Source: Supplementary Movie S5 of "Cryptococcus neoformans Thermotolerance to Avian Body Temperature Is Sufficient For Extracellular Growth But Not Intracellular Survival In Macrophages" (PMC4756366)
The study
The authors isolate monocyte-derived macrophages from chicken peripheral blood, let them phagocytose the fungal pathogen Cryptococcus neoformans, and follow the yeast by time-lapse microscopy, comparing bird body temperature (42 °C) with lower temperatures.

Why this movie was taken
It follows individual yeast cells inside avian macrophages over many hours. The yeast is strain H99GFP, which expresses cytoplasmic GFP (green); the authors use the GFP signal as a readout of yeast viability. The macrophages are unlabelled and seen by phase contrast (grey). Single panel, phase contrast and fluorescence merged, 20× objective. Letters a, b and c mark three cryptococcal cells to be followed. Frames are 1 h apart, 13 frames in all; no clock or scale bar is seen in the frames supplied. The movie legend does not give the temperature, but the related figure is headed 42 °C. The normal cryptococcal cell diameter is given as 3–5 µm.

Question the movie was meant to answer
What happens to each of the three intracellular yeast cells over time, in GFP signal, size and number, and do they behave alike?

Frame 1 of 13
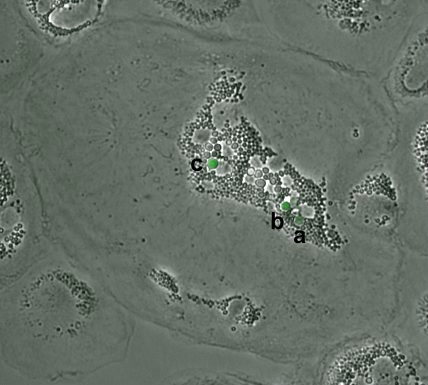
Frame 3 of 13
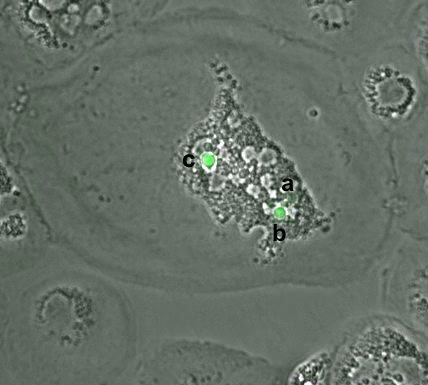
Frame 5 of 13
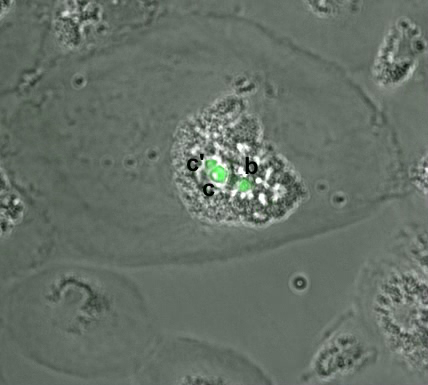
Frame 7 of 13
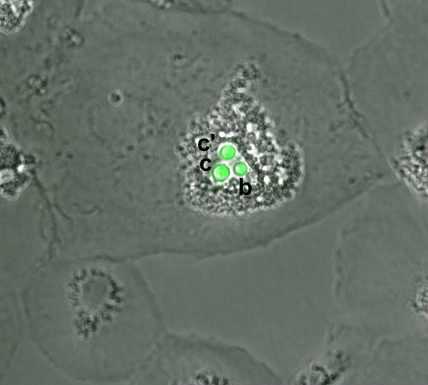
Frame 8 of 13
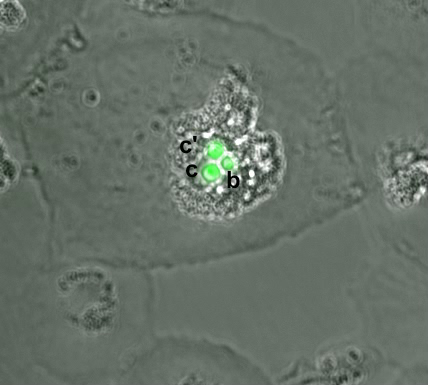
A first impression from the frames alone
Satellite organelle clusters merge into one centre: possible consolidation after macrophage fusion. Seen: in frames 1 and 2 the very large host holds several separate vesicle clusters, some curving round a smooth, nucleus-sized clear patch. They draw into the main mass by about frame 4, and the elongated mass becomes compact. Neighbouring single macrophages show the same ring of vesicles round one clear centre. Inference: the clusters may be perinuclear organelles of recently fused cells, whose nuclei and centrosomes then congregate; b and c could have entered in different cells and been brought together by this. Ordinary dynein-driven vesicle transport in one big cell is the alternative.

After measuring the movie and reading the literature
Outlying vesicle clumps join a giant macrophage's centre
In one very large bird macrophage, outlying clumps of vesicles moved inward and joined the main vesicle mass within about two hours, but nothing in the movie tests whether these clumps came from cells that had recently fused.

This is one host cell and one event. The macrophage is very large, about seven times the area of its lower-left neighbour by hand outline. In frame 1 most of its vesicles lie in one elongated mass, but a chain lies well below it, ending in an arch around a smooth grey patch. The first reader saw this correctly. Segmentation puts the chain 60.8 px from the main mass in frame 1, in three pieces 11-33 px away in frame 2, and leaves none separate in frame 3, where the arch is a notch in the main border. The mass then rounds up, its axis ratio falling from 2.17 to 1.1-1.2.

Two measurements are awkward. Main-mass area rises by only 645 px between frames 2 and 3, against 3292 px of satellites, so the transfer rests on position and shape rather than area. Focus also softens in frame 3, although the arch, cell edge and single dots remain visible.

How does it move? In the first hour the lower edge hardly shifts relative to a neighbour, while the arch moves about 35 px away from it. In the second hour the edge pulls in by about 57 px, and host area later stands about a fifth lower. So inward movement seems to start before retraction, with the caveat that the edge was hand-read.

Does it mean recent fusion? That is untested: no nuclei or membranes are labelled and the earlier hours are missing. In favour, the satellite area is of the order of one neighbour's vesicle ring, and the arch resembles the horseshoes of small cells in Movie S2. Against, no fusion is seen in 13 frames and no second outline is found. In S2, three cells by eye compact their vesicles without visible fusion while at least three others do not; Fig 2b shows outlying groups drawing in within one more host. Compaction is therefore no proof of fusion, though none of these is an exact match to the merger. The idea that it brought yeasts b and c together does not hold: both are in the main mass from frame 1, 70-89 px apart until frame 4, and meet only in frame 5.

The paper does not discuss this, and Fig 5a is cropped to yeast c. Macrophage fusion and ordered nuclei in giant cells are known. Best reading: centring of vesicle territories inside an existing giant cell, about 60%; recent fusion about 20%. The unreleased 2-minute phase frames, a nuclear dye and two-colour membrane labels would decide.

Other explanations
1. RECENT FUSION (the first reader's reading), about 20%. Tests needed: fusion seen, nuclei counted, membranes in two colours; none can be run. FOR: host about 7 times one neighbour's area; satellite vesicle area (3541 px) of the order of one neighbour's ring (about 2340 px); the arch resembles perinuclear horseshoes of small S2 cells. AGAINST: 0 fusion events in 13 frames, no residual boundary in frame 1, patch smaller than the clear centres of both neighbours measured. The sub-claim that this brought yeasts b and c together is not supported: both were already in the main mass and converged only after the satellites were in.

2. PASSIVE DRAGGING by edge retraction, about 13%. FOR: edge pulls in about 57 px between frames 2 and 3, faster than the arch. AGAINST: between frames 1 and 2 the arch leaves a nearly still edge (42 to about 77 px); that edge was hand-read.

3. A separate thin macrophage over or under the host, about 5%. AGAINST: no second outline in contrast-stretched frames 1-3.

4. FOCUS LOSS hiding the satellites, about 2%. FOR: focus index drops to 7.1 at frame 3. AGAINST: the arch is still seen, attached, and single dots remain visible.

The clear patch may be a nucleus, a vacuole or plain cytoplasm. Its lack of the bright halo of vacuole-like patches in the main mass slightly favours a nucleus (inference).

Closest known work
NEAREST OPENED: PMC7554939 (passages read), review of osteoclast and macrophage fusion. Live imaging shows collided cells occasionally fusing in minutes and long processes between cells; it cites early films in which chicken monocytes contacted chicken osteoclasts before membrane fusion. Same: fusion in avian monocyte-lineage cells is known. Left as new: the sight of outlying vesicle clumps joining one centre in an infected chicken macrophage, which the passages read do not describe; fusion as its cause is untested.
PMC9035892 (passages read): giant cell review; Langhans cells have nuclei in a circle or horseshoe, and some macrophages fuse spontaneously in culture. Differs: static patterns, no merging of clusters.
Not opened, search opening only: PMC4911178 (nuclear clustering in syncytiotrophoblast), PMC7348834 (dynein pulling centres centrosomes; supports the ordinary mechanism), PMC3207863 (LIS1/dynein in osteoclasts).
Searches for Cryptococcus with macrophage fusion and chicken macrophage polykaryons gave no direct match; ten or fewer searches of open papers cannot show absence.

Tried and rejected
A radial-streak detector for extra microtubule asters found a star of fine lines left of the main mass in frame 1 at (119,135), score 0.303 against a map s.d. of 0.082, and a weaker one in frame 2 at (75,162), 0.255. Cell edges score as high and the later candidate sits at the host margin, so it may be a membrane pucker; not used as evidence, though it is a point against a single centre. Automatic clear-patch sizing failed its positive controls and was dropped. Area balance of the merger was checked and does not close (+645 px against 3292 px). Global registration was not used because every cell moves and no fixed debris was found. The pale bubble clusters of frames 10-13 look different and are not the same event.

